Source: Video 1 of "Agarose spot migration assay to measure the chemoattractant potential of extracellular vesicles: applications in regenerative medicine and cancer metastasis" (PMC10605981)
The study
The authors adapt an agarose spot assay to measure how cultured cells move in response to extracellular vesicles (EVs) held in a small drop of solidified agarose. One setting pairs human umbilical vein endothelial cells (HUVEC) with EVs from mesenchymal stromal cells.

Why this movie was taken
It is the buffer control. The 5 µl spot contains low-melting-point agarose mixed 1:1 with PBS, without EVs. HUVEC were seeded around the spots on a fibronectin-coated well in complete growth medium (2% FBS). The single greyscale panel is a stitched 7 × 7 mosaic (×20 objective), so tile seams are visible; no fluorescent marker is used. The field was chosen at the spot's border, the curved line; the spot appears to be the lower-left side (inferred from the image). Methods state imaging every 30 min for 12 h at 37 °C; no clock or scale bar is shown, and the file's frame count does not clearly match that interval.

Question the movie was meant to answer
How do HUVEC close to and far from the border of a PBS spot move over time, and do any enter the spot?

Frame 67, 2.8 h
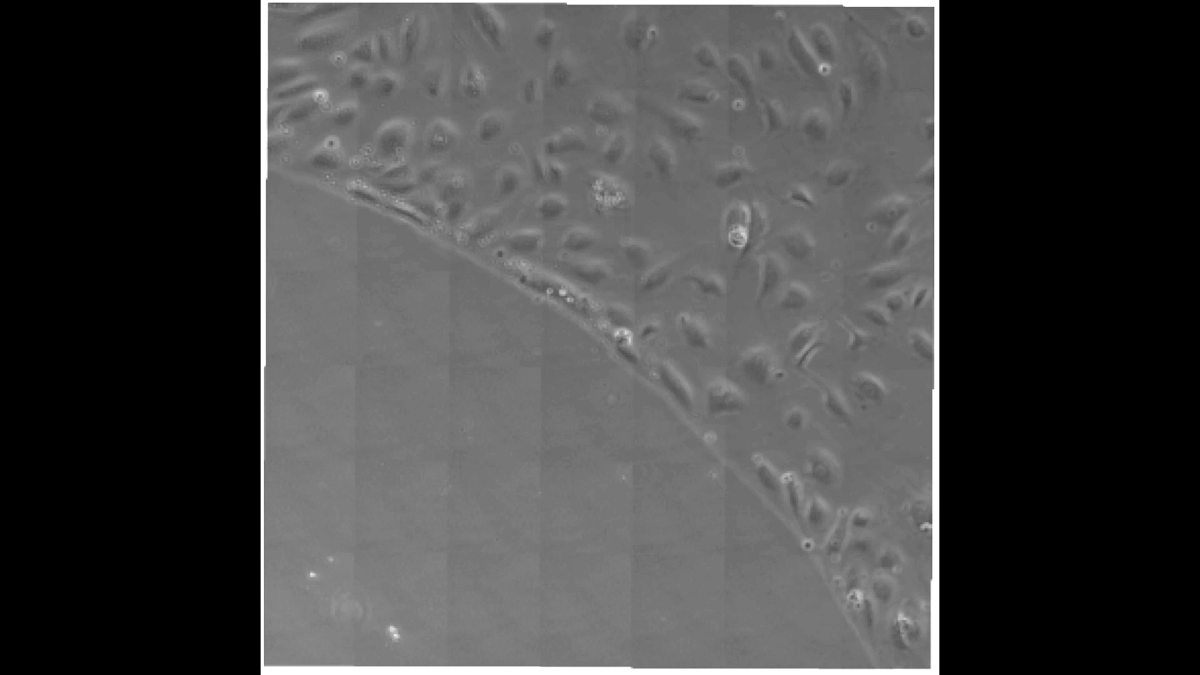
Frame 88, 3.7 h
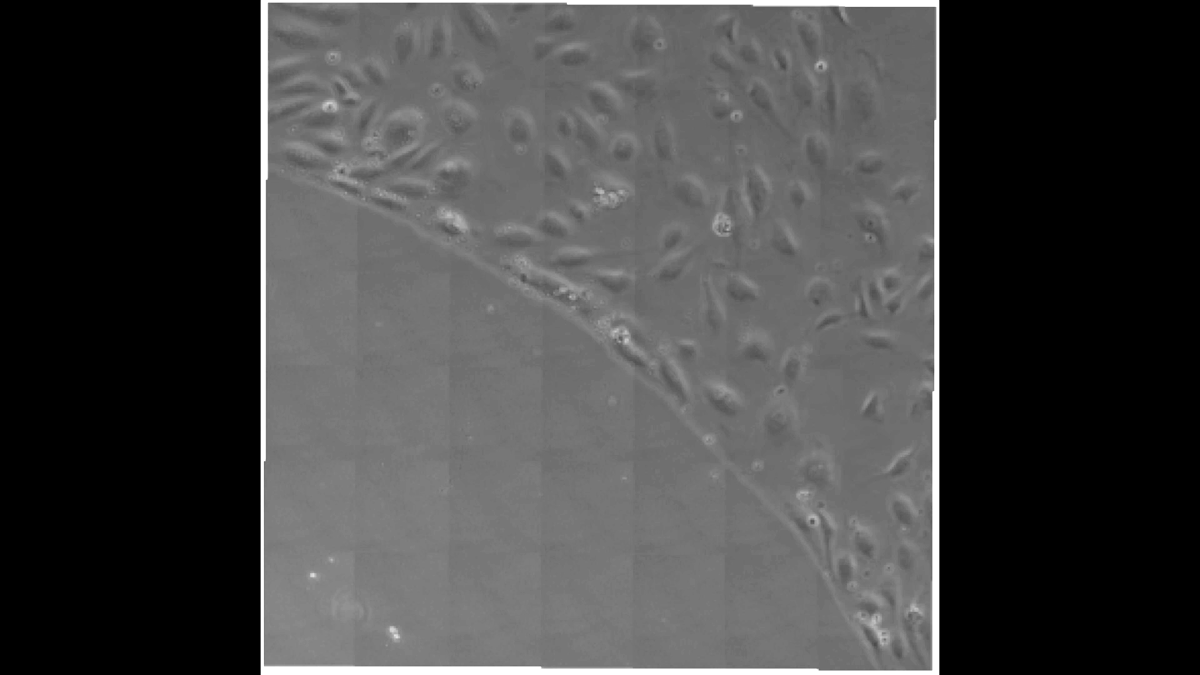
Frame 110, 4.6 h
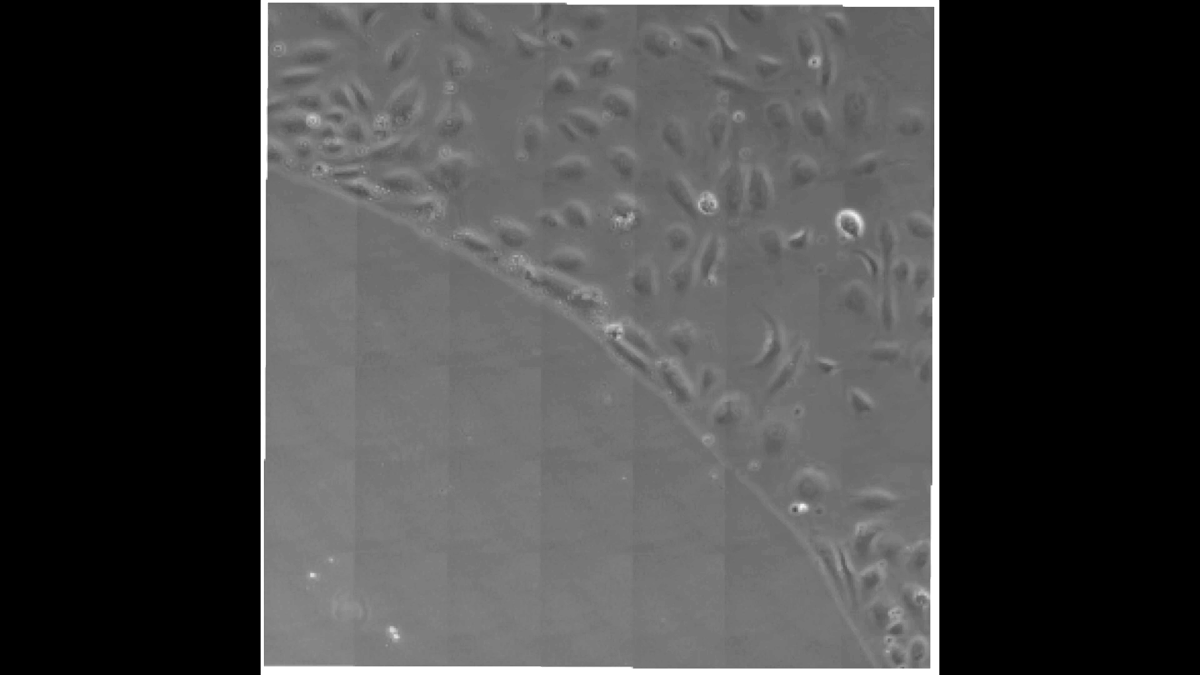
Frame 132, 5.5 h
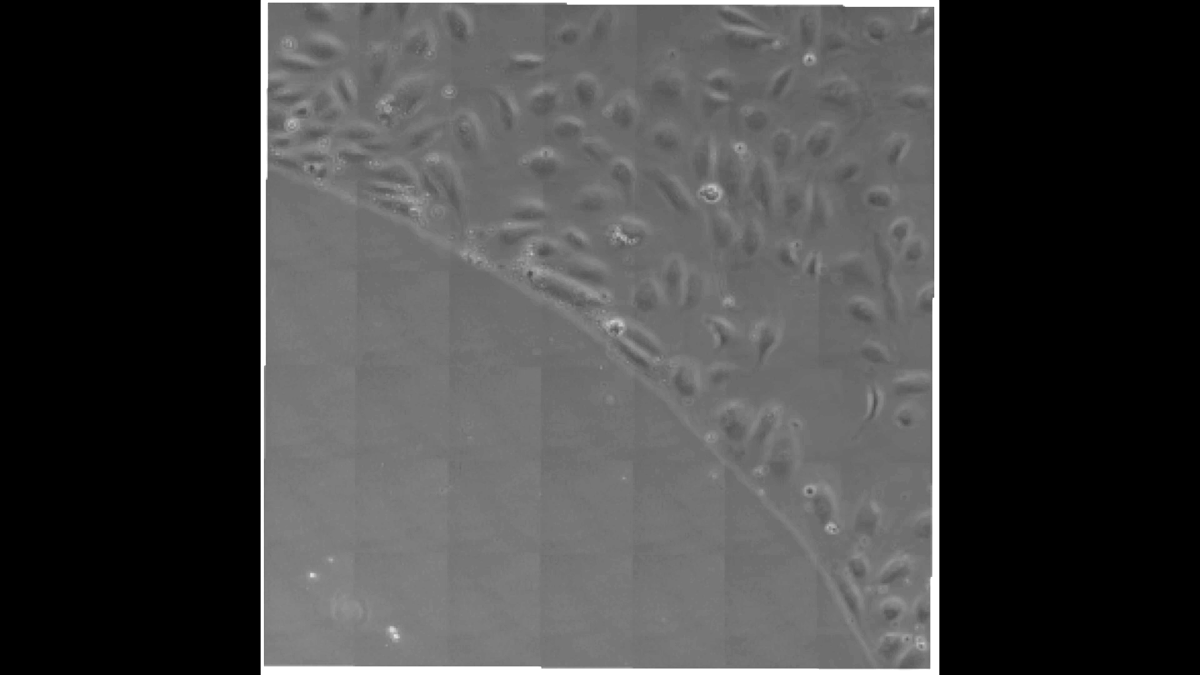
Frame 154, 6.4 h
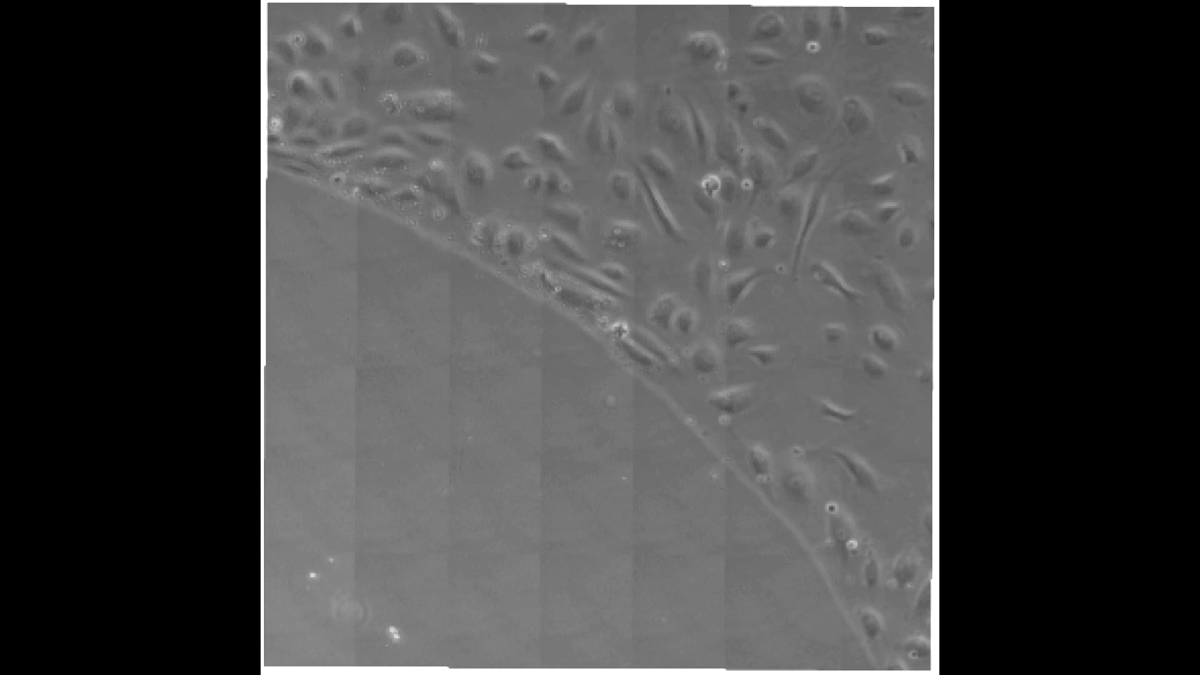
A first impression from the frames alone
Cells at the lower border share a sustained slide along the edge, which opens the bare stretch. Seen: a small group of narrow cells moves along the gel toward the lower end of the field in nearly every distinct image from about 2.1-2.8 h until it reaches the field margin near 5.8 h. A string of broad cells one row behind shifts the same way until about 8 h. The granular mass at the middle of the border hardly moves until about 7.3 h, so the gap opens between that mass and the departing cells. Specks inside the gel and the edge line stay put, which argues against stage drift. This qualifies my notes, which called the motion undirected: it looks unbiased toward or away from the spot, but for hours it shares a direction along the edge. Inference: contact guidance with cell-cell coupling or follow-the-leader behaviour could turn random motility into one-way edge flow. That would change border counts without chemotaxis.

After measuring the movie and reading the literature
Cells glide along the gel edge, both ways
At the rim of one gel spot without attractant, most blood-vessel cells close to the edge moved along it and not toward or away from it, but cells on the upper and lower stretches went in opposite directions, so the rim channelled movement without giving it one direction.

What cannot be settled comes first: one PBS spot was filmed, nothing alters the edge or cell junctions, and the full-dose movie is too poorly aligned to compare. Cause and mechanism are therefore inferred.

The first reader saw cells at the lower gel border slide one way for hours and open a bare stretch. The slide is real. In 40 distinct mosaics, unrolling the border shows narrow cells travelling to the field margin with broad cells behind. Mean velocity is +4.8 px per mosaic, positive in 19 of 19 steps; 21 of 27 moving tracks go down and 6 go up. Specks in the gel stay still.

Two corrections follow. The border does not share a direction: in the upper third 17 of 19 tracks go the other way. And the slide alone does not make the gap: broad cells refill it, then it reopens as some go on down while those at its upper end turn back or leave the edge.

The stronger feature is motion parallel to the edge. Because the static edge line could have fooled the matcher, I blanked it and repeated the tracking. Near the edge 50 of 69 tracks moved more along than across, against 54 of 118 far away. Steps across the edge shrink by almost half within about 40 px; steps along it barely rise. This is what a barrier would do to ordinary motility. Results against it: without blanking, the same zone gave only 37 of 66, so the strength depends on settings; the half-dose movie gave 30 of 43 blanked but 27 of 46 unblanked, with weak ratios beyond 16 px; full dose gave 6 of 9 and is uninformative. Track fragments are not fully independent.

The slide's size is notable, not exceptional: matched strips of remote cells reach it in 2-9% of placements, and this stretch was picked after viewing. Neither other movie shows a comparable slide. Edge-specific coupling is not supported, since neighbour correlation is higher at the border here but lower in both other movies.

I favour local guidance by a barrier (0.65), perhaps with spreading from the crowded middle. A one-way current is contradicted.

Passages read in the paper do not discuss this, but its control-border rose plot peaks about at right angles to the spot direction. The nearest work opened shows epithelial cells moving along silk edges. What remains new is only this setting: endothelial cells beside an agarose spot, streaming both ways.

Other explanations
1. Cell-cell coupling or follow-the-leader flow special to the edge (about 0.15 as a needed ingredient). For: neighbours 28-50 px apart correlate 0.27 at this border versus 0.15 remote. Against: half dose reverses it (0.14 versus 0.24); full dose 0.39 versus 0.44; the first value includes shared mean flow. VE-cadherin dependence is untested.
2. Outward spreading from the crowded middle of the border (about 0.25, may coexist). For: upper third 17 up and 2 down, lower part 21 down and 6 up, i.e. flow diverges from a dense, nearly still mass. Against: density was not measured against flow; not seen in 2 of 2 other movies, whose seeding differs.
3. Tracking artefact from the static edge line or elongated cells (about 0.1). Against: the effect survives, and in tracks grows, when the line is blanked. Elongated cells lying along the edge could still match less precisely along their length; not separately tested, though the kymograph streaks show real displacement.
4. Stage drift or stitching (<0.03). Gel specks are static after mosaic 8; opposite signs at two ends of one edge cannot be drift.
5. Attractant or medium flow along the edge (about 0.05). A uniform flow would not reverse between halves.
6. A one-way edge current (about 0.05). Contradicted by the 17-to-2 reversed upper border and 0 of 2 other movies.

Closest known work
Nearest opened: PMC3504005 (opened by keyword), corneal epithelial cells on ridged silk films: border cells align with and migrate along the topographic edge, and across-edge sheet migration is about 3-fold less efficient. Same: edge-parallel bias with across-edge motion suppressed. Differs: epithelial sheet, repeated ridges. Left as new: only that HUVEC do this beside one PBS agarose spot, in a layer about 40 px deep, with opposite local directions.
PMC5430824 (opened by keyword): agarose spot assay with PC-3 cells, which do not go under spots lacking chemokine. Same assay; no along-edge analysis in passages read.
Abstract openings only: PMC7357833 (contact guidance as gap avoidance on fibronectin lines), PMC12470623 (symmetrical patterns typically give bidirectional guidance), PMC4776176 (endothelial leader cells under geometric confinement).

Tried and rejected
Stage drift: rejected with static gel features. Edge-line artefact in the matcher: tested by blanking gel and line and using smaller templates; effect kept in this movie, weaker and less consistent in half dose. One shared direction: rejected, 17 of 19 upper tracks go the other way. Edge-specific coupling: not reproduced. Slide as sole cause of the gap: rejected. Subtracting each mosaic's median displacement did not make the full-dose remote zone isotropic. Could not be run: VE-cadherin block, no-spot well, whole perimeter, second PBS spot. An earlier 5-step track count (19 down, 7 up of 37 in the lower border) included static specks; a check replaces it. No micron scale was adopted.

